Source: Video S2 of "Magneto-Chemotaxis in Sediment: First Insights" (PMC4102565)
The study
The authors use microcosms of lake sediment (Lake Chiemsee, Germany) to test how wild magnetotactic bacteria use magnetic fields and chemical sensing to move in sediment. The bacteria carry chains of magnetic crystals that passively align the cell with a field. Two types are studied: Candidatus Magnetobacterium bavaricum, a large rod about 10 µm long, and unspecified cocci about 1 µm across.

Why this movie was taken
Bacteria cannot be watched directly inside opaque sediment, so a hanging drop was prepared with more sediment than usual, to film M. bavaricum swimming close to particles. The cells are wild and unlabelled; this is a single greyscale transmitted-light view, 720 by 576 pixels. Coils apply a field in the image plane, pointing right at first; the caption says its direction is reversed at 0:46 of the video. Printed text gives field settings (7.30 Oe, angle 0.0 deg in the first and last frames); a white line in a circle at left marks field direction. The drop edge is on the right. No clock, frame interval or scale bar is given.

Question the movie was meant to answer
How do swimming M. bavaricum cells behave when they meet sediment particles in a magnetic field?

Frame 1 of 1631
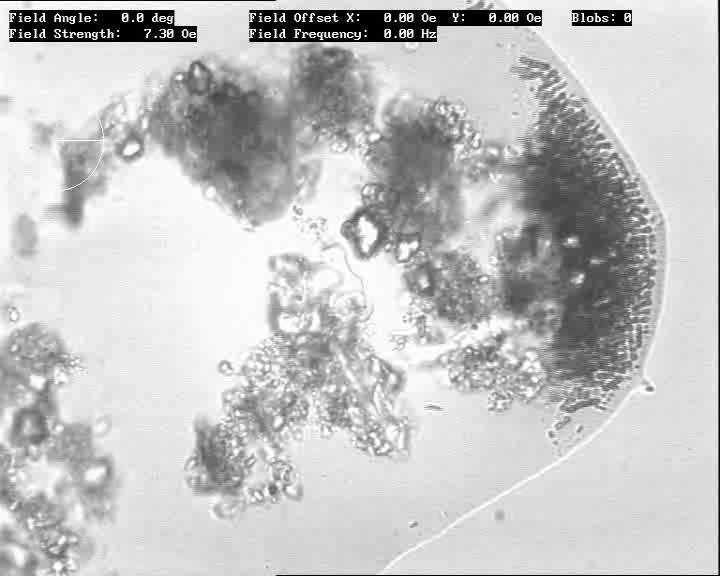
The system is a drop of lake sediment whose wild *M. bavaricum* swim under a magnetic torque. In other work, each large rod carries several bundles of magnetite chains that make it a compass needle, and a tuft of flagella at one end. A uniform field only turns the cell, without pulling it along, so flagella must supply the travel. Oxygen and other chemical cues can modify swimming direction, and sediment particles add physical obstacles. The reversal will test whether the cells turn and swim back, and what happens when they meet grains.

At present the population is held at the end of its magnetic path. Hundreds of rods are packed against the drop's edge, on the side the 7.30 Oe field points to (over ten times Earth's field). Many at the crowd's border lie roughly parallel to the field, end-on to the meniscus, while some at its lower tip are tilted. Few recognisable rods remain in the open water among the sediment aggregates, so most have probably already swum across and are still pushing against the air-water boundary. Attraction to oxygen at the edge could contribute, and one frame cannot separate the two; the reversal should help. Fine comb-like video streaks in the crowd hint at active movement, but swimming itself cannot yet be judged.

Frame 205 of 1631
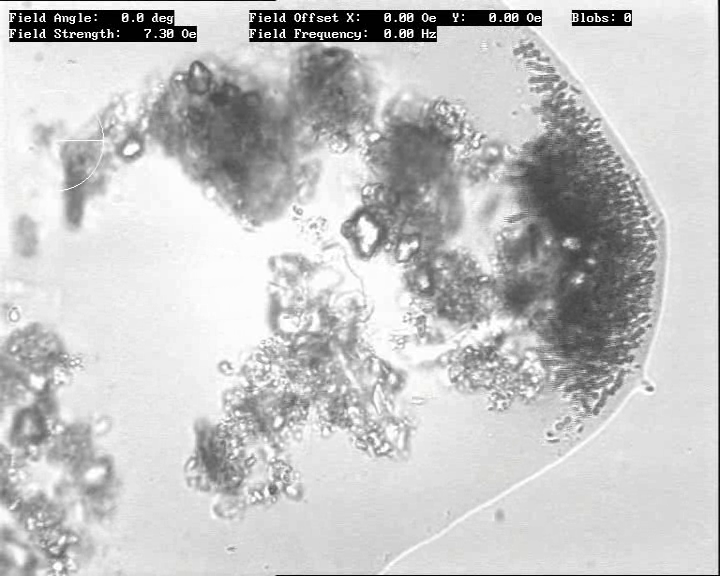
With the field unchanged, the population stays pinned at the meniscus while its members keep moving: rods along its front and at both tips change places and tilt, and its rear fringe keeps shifting. A passive magnetic pile should settle once aligned, so this turnover probably reflects flagella still driving cells against the boundary and their neighbours.

Behind the sediment, one late rod shows what a grain can do to a swimmer. It swims in along the field at roughly 38 µm/s (if playback is 25 frames per second), meets the grains around the gap between the aggregates, then backs away against the field for about 5-6 body lengths at roughly half that speed. It then moves forward again and re-enters the gap. Its axis stays mostly along the field throughout, so it probably reversed its flagella while torque held it in line. A second rod meets the lower aggregate and also begins to back off.

Another blurred rod leaves the lower aggregate and crosses the open water below it to join the crowd, a single late arrival. Much smaller rods, about 4 µm long and probably another species, leave the crowd's lower tip and return. The aggregates stay put, which argues against bulk drop flow. Oxygen attraction at the edge remains a possible contributor.

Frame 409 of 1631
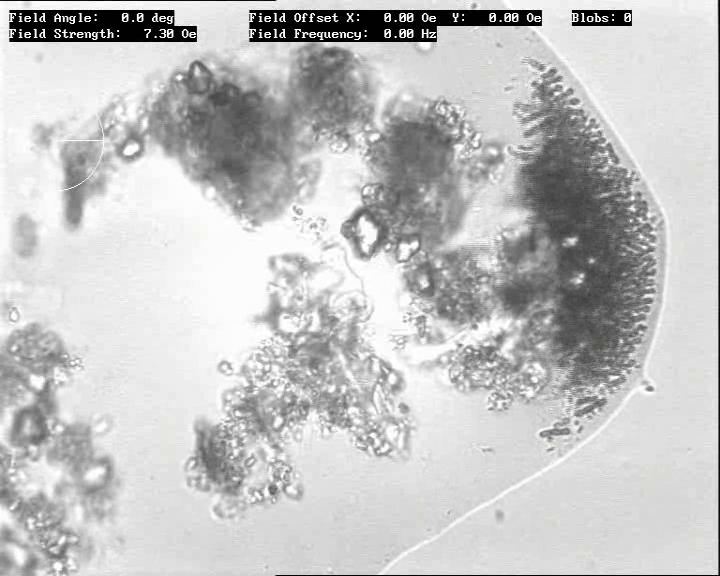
The population is still in a moving steady state: magnetic steering holds it at the meniscus while individual cells keep rearranging. The front rank changes between samples, with rods lying end-on to the edge in some places and tilted or nearly parallel to it in others, especially toward the lower tip. The field should turn each rod back into line, so these tilts probably come from neighbours and the curved boundary pushing on cells that are still swimming.

Behind the sediment, the second rod that met the lower aggregate completes the same cycle as the first. It backs about four body lengths against the field, then swims forward again and reaches the aggregate, where it can no longer be followed. Two cells now show the sequence of contact, retreat and retry, so backing off is a real response here, perhaps a touch- or chemically triggered flagellar reversal. Meanwhile other dark rods pass along the gap toward the crowd.

The crowd's rear fringe keeps reaching out and shrinking back, and comb-like streaks mark cells moving between the two interlaced scans of a video frame. A soft shadow in the gap beside it, probably loose sediment, is steady until an abrupt jump near frame 387, where the recording is evidently cut, and then it is gone. The aggregates themselves stay fixed. Magnetic and oxygen guidance remain inseparable.

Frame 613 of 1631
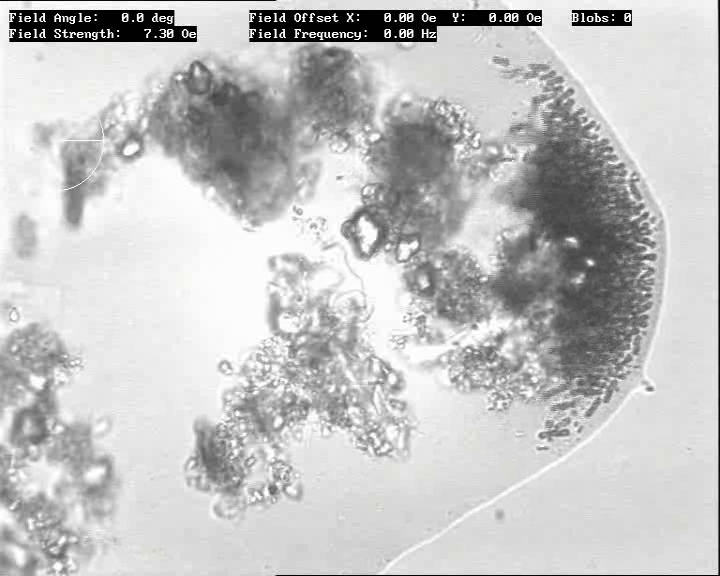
The population remains magnetically trapped at the meniscus with no net dispersal, but single rods now visibly leave it and come back. From the rear fringe, one rod reaches about a body length into the open gap against the field, hangs there for roughly 0.2 s (at 25 frames per second), then is drawn back into the mass. Soon afterwards another lies clear of the upper tip, nearly along the field, and also returns. These are brief backward excursions rather than arrivals, probably flagellar reversals, since the magnetic torque sets a cell's axis but does not stop it backing along it. *M. bavaricum* is thought to prefer low oxygen, so backing away from the air-water boundary is plausible, but jostling by neighbours could also push cells out.

True arrivals occur too: a blurred rod crosses open water with the field at roughly 40 µm/s and enters the gap between aggregates. The rear fringe as a whole still reaches toward the nearest grains and retreats without lasting gain, and those grains do not shift. Front-rank rods keep tilting and realigning, so crowding still competes with magnetic torque.

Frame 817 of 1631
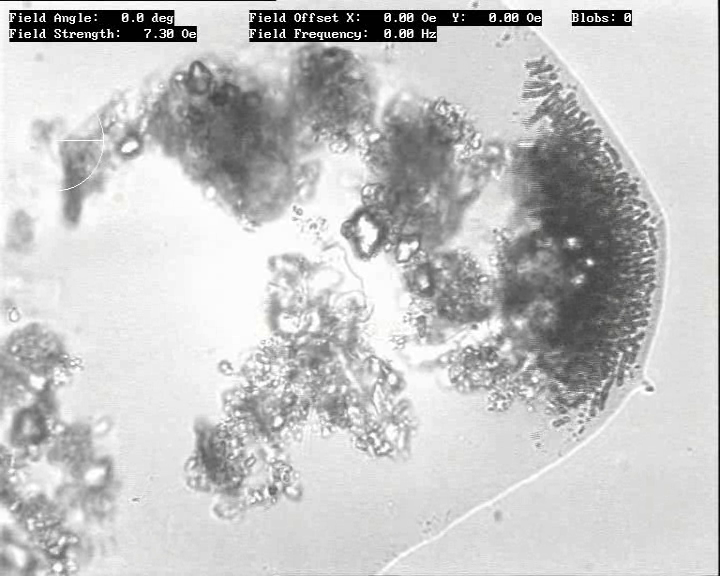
The population is still held at the meniscus by the unchanged field, while small groups of rods come and go at its edges. At the upper edge one rod swims out against the field until it lies about a body length clear, then slips back in, the whole excursion taking roughly 0.7 s (at 25 frames per second). Others come the opposite way, and one rod in the gap moves with the field until it merges with the rear fringe. Both short reversals and fresh arrivals therefore feed the exchange at the crowd's margins. The lower tip has drawn in, and much of the front rank still meets the edge end-on.

The sediment is not wholly rigid. A soft, dark arm of the aggregate facing the crowd's rear is present in the gap straight after another cut in the recording, near frame 657, so its arrival was not filmed. It persists for a while, then swings to a new angle in continuous footage, although the larger grains hardly move. Swimming cells or the local flow they stir could be bending it, but no cell is seen pushing it.

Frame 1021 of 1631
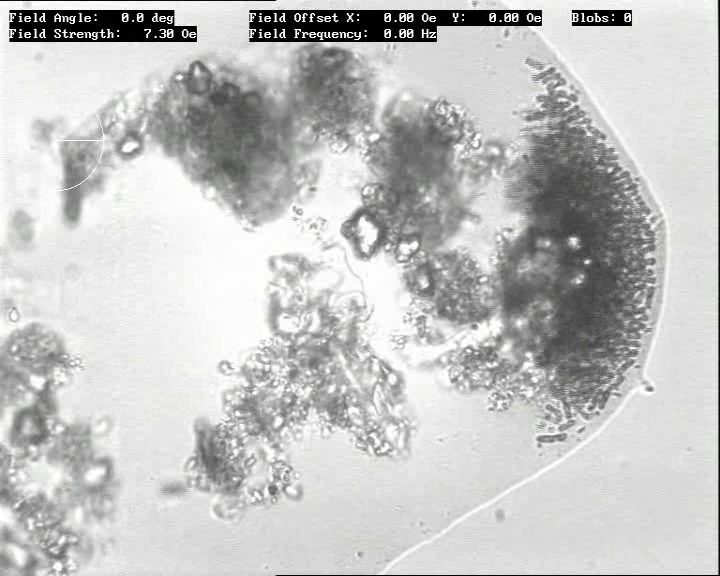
The rods are still trapped at the meniscus by the unchanged field, and the clearest activity is now on the far side of the sediment, where one swimmer repeatedly tests a grain. A blurred rod, probably an out-of-focus *M. bavaricum*, swims in along the field at roughly 36 µm/s (at 25 frames per second) and reaches the margin of the lower aggregate. It reappears backing away against the field at about half that speed, for about three body lengths. In open water it tilts obliquely, swings back into line and swims forward to the aggregate again. This repeats the contact, retreat and retry seen earlier. The retreat happens without an immediate turn, so it probably comes from a flagellar reversal, while the tilt at the turning point may mark the switch back to forward swimming. Whether touch or local chemistry triggers it cannot be told.

A second rod comes in lower down and is just short of the lower aggregate's tip. Behind the crowd, rods at the lower tip now extend farther along the meniscus, while many in the front rank show shorter outlines, perhaps because crowding tips them out of plane, though focus could contribute. The soft sediment arm swings again, still without a visible pusher.

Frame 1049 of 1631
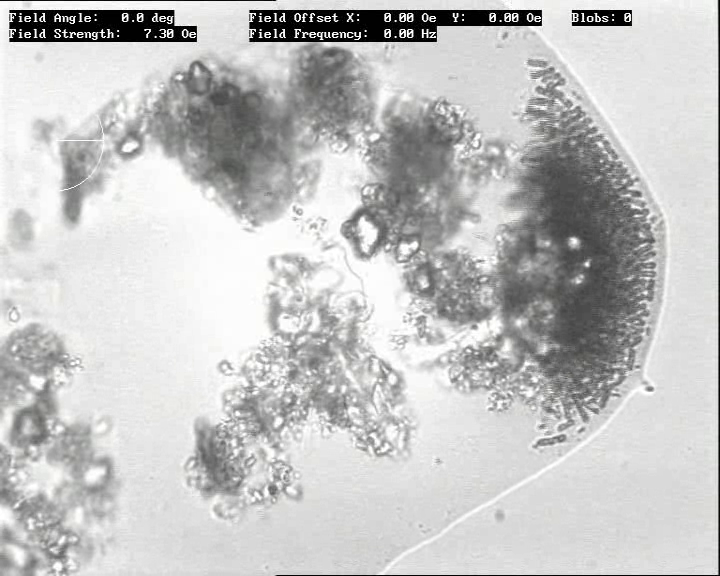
The system is still in its magnetically pinned state, and this continuous interval of about a second shows how quickly cells rearrange inside it. Along the meniscus, many front-rank rods regain long outlines and meet the edge end-on, while those near the lower tip fan out obliquely. Nearby grains stay similarly sharp, which favours rods rocking back into the image plane over a focus change. Magnetic torque probably restores their alignment while flagellar thrust, the curved boundary and neighbours keep disturbing it.

The blurred rod near the lower aggregate completes its approach. It swims into the aggregate's tip within about six frames and its dark outline then stays there, merged with the grains, as expected of a cell held against an obstacle by torque and thrust. Unlike the rod above it, it does not back away. That retrying rod also reaches the aggregate again and is lost against it.

The rear fringe of the crowd forms and loses small tufts within a few frames, with streaked motion between the main mass and the upper tip, yet the crowd gains no ground toward the sediment.

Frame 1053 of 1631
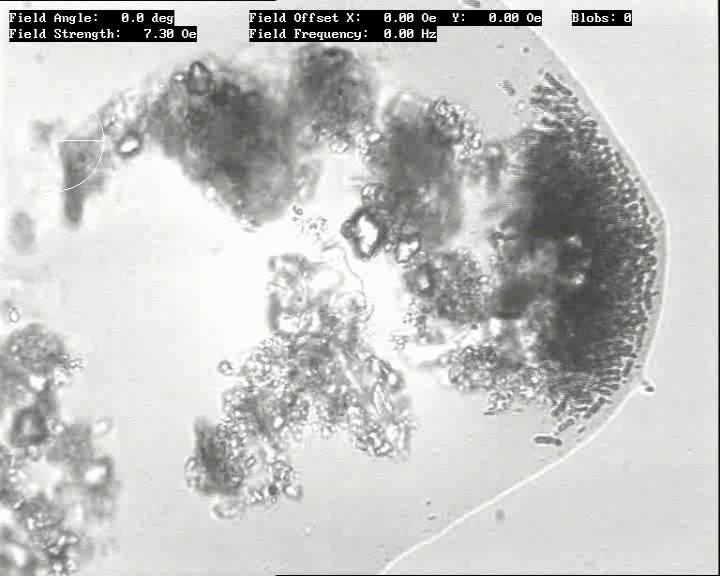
The population is still trapped by the unchanged field, but the recording has been cut within these few frames, so the differences are two separate moments of the same pinned state rather than a sudden event. Free small rods and soft sediment all jump position in one step while the large grains stay in place.

In the later moment, front-rank rods that met the meniscus end-on with long outlines mostly look short, consistent with tilting out of plane. The bright centres of grains embedded in the crowd are dimmer, so overlying cells or a slight focus change could contribute. A few rods stand separate behind the upper tip, and one lies apart along the field at the lower tip. Soft material now reaches across the gap toward the crowd in place of the sediment arm's projecting tip.

The crowd's overall extent is unchanged across the missing time, which shows how stable the magnetic trap is, but no speed can be read from this step.

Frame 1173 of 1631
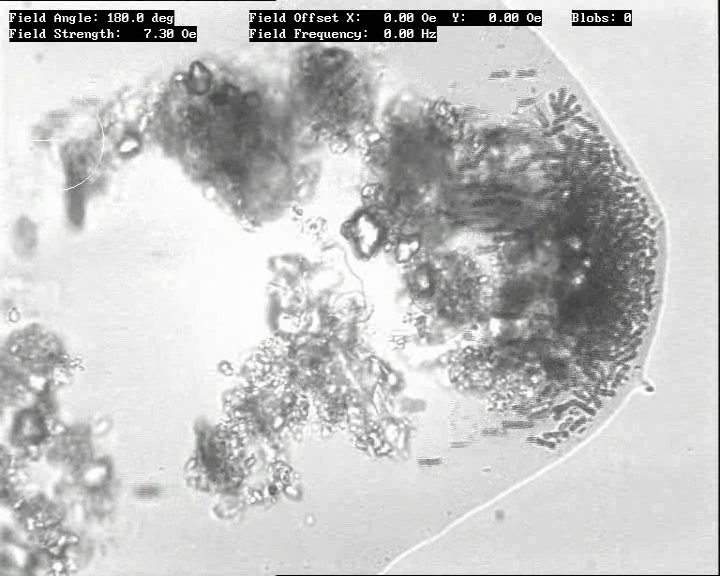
The population is breaking away from the meniscus because the field has reversed (now 180 degrees). The crowd was still compact just after the switch. By now its rear cells have crossed the gap in field-aligned streaks and reached the nearest aggregate, while the larger grains stay put, which argues against bulk flow. The switch falls where the caption's 0:46 puts it at 25 frames per second, and the first streaks reach the aggregate in under a second.

An isolated rod at the lower tip shows the mechanism. Within about ten frames of the switch (0.4 s) it stands across the field, tilts through an oblique angle, comes into line and swims off the opposite way. Torque thus turns the cell end for end, and its flagella then drive it.

Rear cells have open water and leave first. Front-rank rods lie jumbled at the edge, and those at the upper tip splay like a fan, probably caught mid-turn or obstructed by neighbours.

The meniscus has not moved, so oxygen attraction alone cannot have held the cells; magnetic guidance dominated. The stream overlaps the aggregate, but whether cells strike it or pass over it is unresolved.

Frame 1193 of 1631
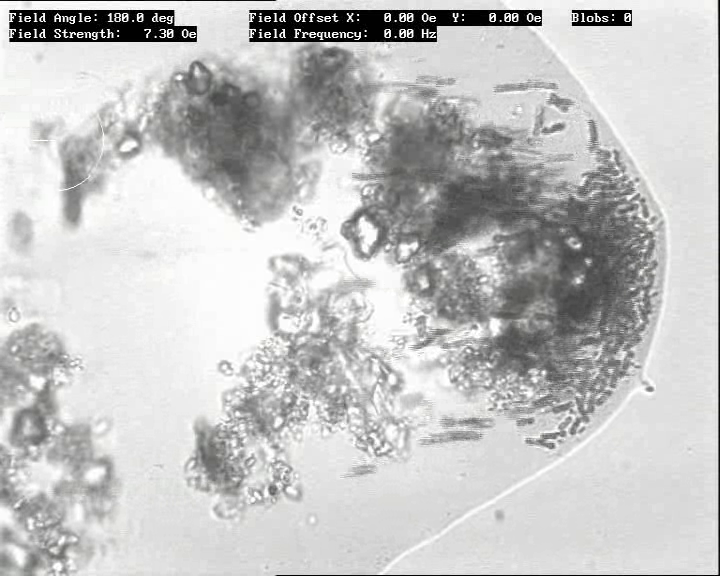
The evacuation is now running into the sediment. Rods streaming off the upper half of the crowd are building a dense, dark wedge in the recess between the facing aggregate and its large grains, as expected if the particles block them while torque and flagella keep driving them forward. Rods stacked at another depth could add to the darkness, but its persistence favours a jam over free passage. The grains stay put.

Other cells get past. One isolated rod below the crowd can be followed along the field for about 2-3 body lengths (very roughly 30 µm/s, if playback is 25 frames per second), and a blurred one moves into open water beyond a small aggregate, having gone around or over it.

The upper flank drains first: its fan breaks up, leaving a string of rods that thins along the meniscus. Two rods left behind stay askew to the field, perhaps stuck or weakly magnetic. Much of the front rank remains at the edge, probably still turning or waiting behind its neighbours.

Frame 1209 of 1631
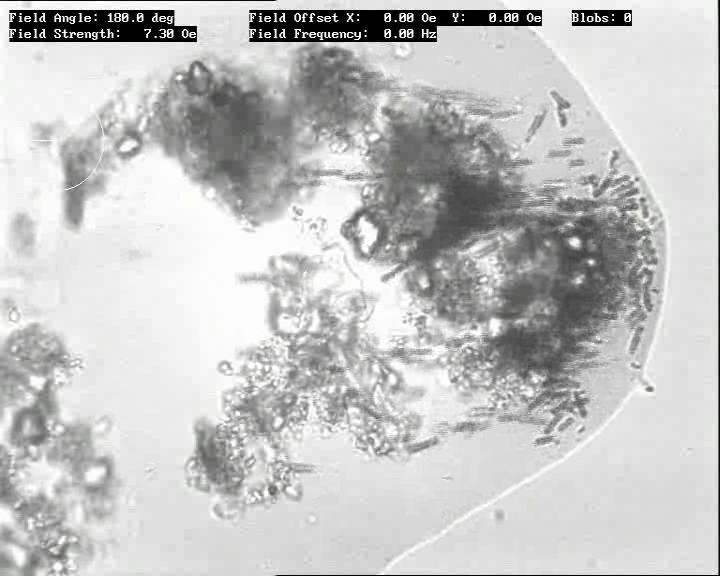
The front rank is now leaving, so the sediment rather than the meniscus is becoming the main trap. Rods on the lower flank line up with the field like comb teeth and peel away, opening clear water behind them. This supports my view that they were turning or waiting behind neighbours. At the upper edge, one rod lying across the field appears to swing into line within about five frames (roughly 0.2 s at 25 frames per second), then moves off, as expected of magnetic torque followed by flagellar thrust.

Single cells can now be seen striking grains. Below the crowd, a rod runs into the projecting corner of the lower aggregate and stops dead; its free end swings up about 30 degrees off the field while its leading end stays put. The isolated rod I followed earlier swims on and meets the same aggregate's lower margin head-on.

The jam persists, with a second dark patch on the lower flank. It leaks, though: a rod emerges from the wedge's narrow end, oblique to the field but parallel to the slot between grains. The walls probably guide it against the torque, so grains can deflect cells as well as block them. Near the lower tip, rods cross in a tangle, and the upper askew pair remains unaligned.

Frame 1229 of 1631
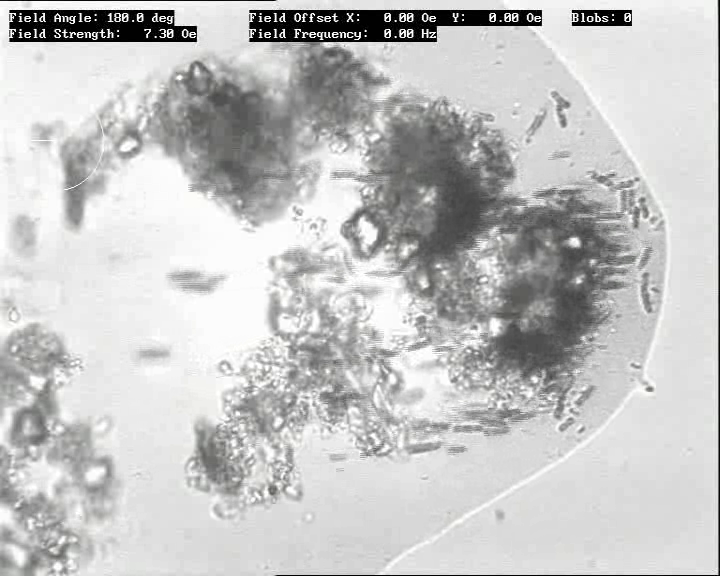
The population has now largely transferred from the meniscus to the sediment. Most front-rank rods have left within about 20 frames (roughly 0.8 s at 25 frames per second), opening clear water behind a dark crust of cells pressed against the facing aggregate. Many stand side by side along the field, so torque and flagellar thrust probably hold them against the grains much as they held them against the meniscus.

Two single cells stay held where they struck the lower aggregate. The one at its projecting corner settles back nearly into line with the field, its leading end fixed. The one at its lower margin pushes head-on for a few frames, then its free end swings steeply across the field within about three frames and it stays there. The torque should oppose such a turn, so its own thrust against the grain or a snag is probably holding it askew.

The trap still leaks. The rod that left the slot obliquely swings nearly into line once clear of the grains, and rods of the lower flank pass in file beneath the aggregate. Two blurred rods beyond the sediment advance steadily at very roughly 30-40 µm/s. A few stragglers lie along or across the meniscus, and the upper askew pair has not moved, which favours sticking or lost motility over slow turning.

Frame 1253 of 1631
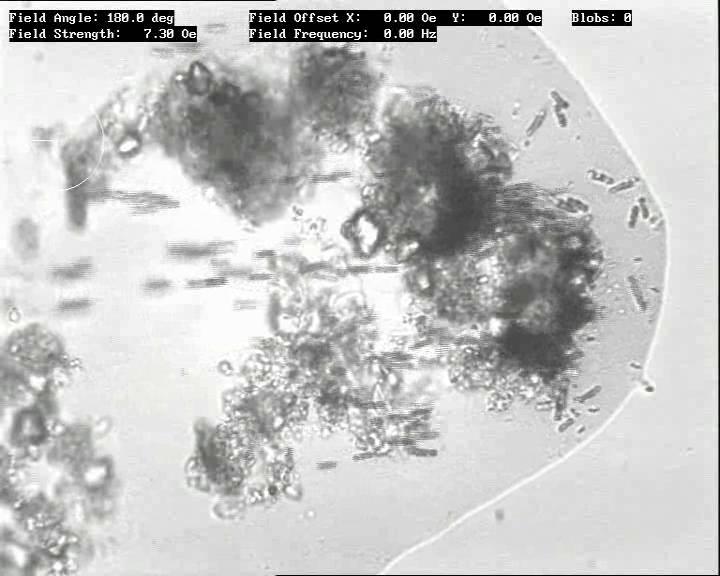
The sediment now works as a leaky filter, holding many cells while others thread through. The outer crust on the facing aggregate flattens as its last projecting rods press in or slip past, and no clear retreat follows. The lower-flank file has swum on into the lower aggregate, where its rods stop in a parallel stack beside the rod already held at its projecting corner. Grains thus block many cells at once, since torque fixes their axis while flagella keep pushing. One later rod slides past under the held rod, so the corner is not a complete barrier.

Meanwhile, rods keep emerging through two gaps between the aggregates and fan into field-aligned strings in the open water beyond. The leading string reaches a dark sediment arm, where it overlaps the arm and its pace is hard to read. One of the two blurred rods I followed earlier was probably two overlapping cells, since it separates into a pair while advancing at roughly 40 µm/s (assuming 25 frames per second).

The upper askew pair remains fixed, and other misaligned stragglers barely move, so they are probably stuck or poorly motile.

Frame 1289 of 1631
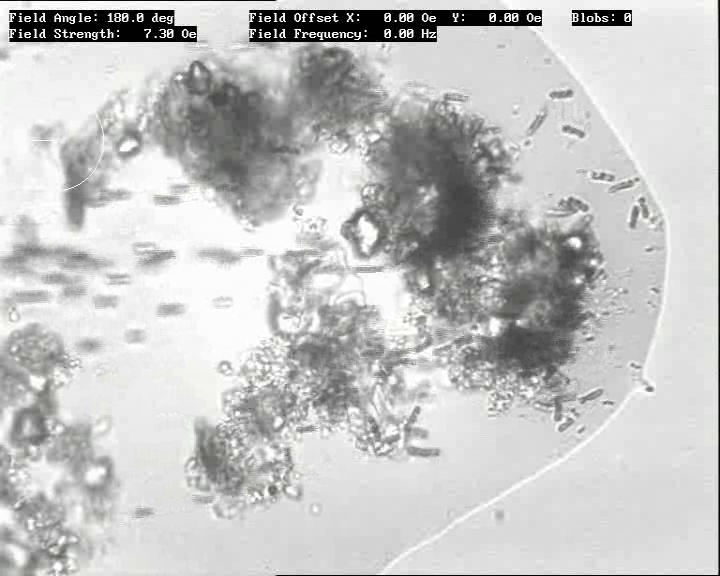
The sediment is still leaking cells, and the escapees now form a sustained stream. Rods leaving the gaps cross the open water in field-aligned files. One pair keeps a nearly constant pace of about a body length every six frames (roughly 45 µm/s at 25 frames per second), as expected of flagellar thrust along a magnetically fixed axis. The leading string passes the dark sediment arm and continues, so it probably passed at another depth.

The parallel stack at the lower aggregate has largely dispersed, so blocking there was temporary for most. The rod held at the projecting corner is an exception: its free end swings away from the field by a third of a right angle or more, then swings back into line, while its leading end stays on the grain. It is therefore attached or wedged at one end but free to pivot. Another rod just above it stays turned across the field, and the one on the lower margin also remains askew. The dark crust on the facing aggregate persists, though its feeding file has drained.

I also need to correct the upper stragglers: one of the "pair" splits into two rods, one swinging into line, so it was probably two cells stuck together that still respond to torque. Its askew neighbour stays put.

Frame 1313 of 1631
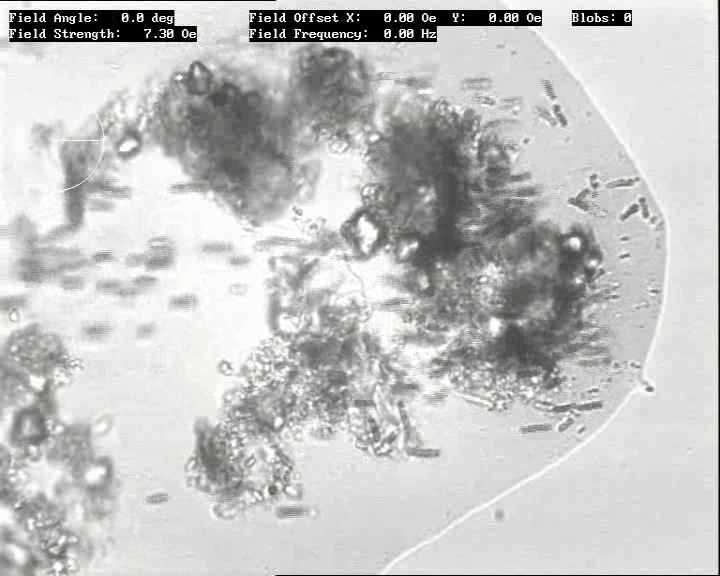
The jam is releasing because the field has been switched back to 0 degrees, so the cells' forward direction points to the meniscus again. The dark crust first stays compact; then, within roughly 8-12 frames of the switch (about 0.3-0.5 s at 25 frames per second), rods bristle from it along the field and push into the water they had crossed. A free rod below the crowd shows the cause of the lag: it swings through a steep angle and comes into line within about 12 frames before it can swim. Many blocked rods had therefore remained motile. The dark core has not cleared, so cells may still be waiting behind neighbours, though sediment contributes too.

The rod at the lower aggregate's corner does not turn with them. Its axis and attached end stay as they were, so the grain holds it firmly enough to resist a half-turn. The rod on the lower margin tips a little further onto the aggregate but does not leave.

Beyond the sediment, the outbound stream no longer advances as a clear file, and rods near the gap lie oblique, probably caught mid-turn. The upper stragglers now swing steeply across the field, so I was too quick to call the askew neighbour fixed: both respond to torque, but turn slowly, perhaps tethered.

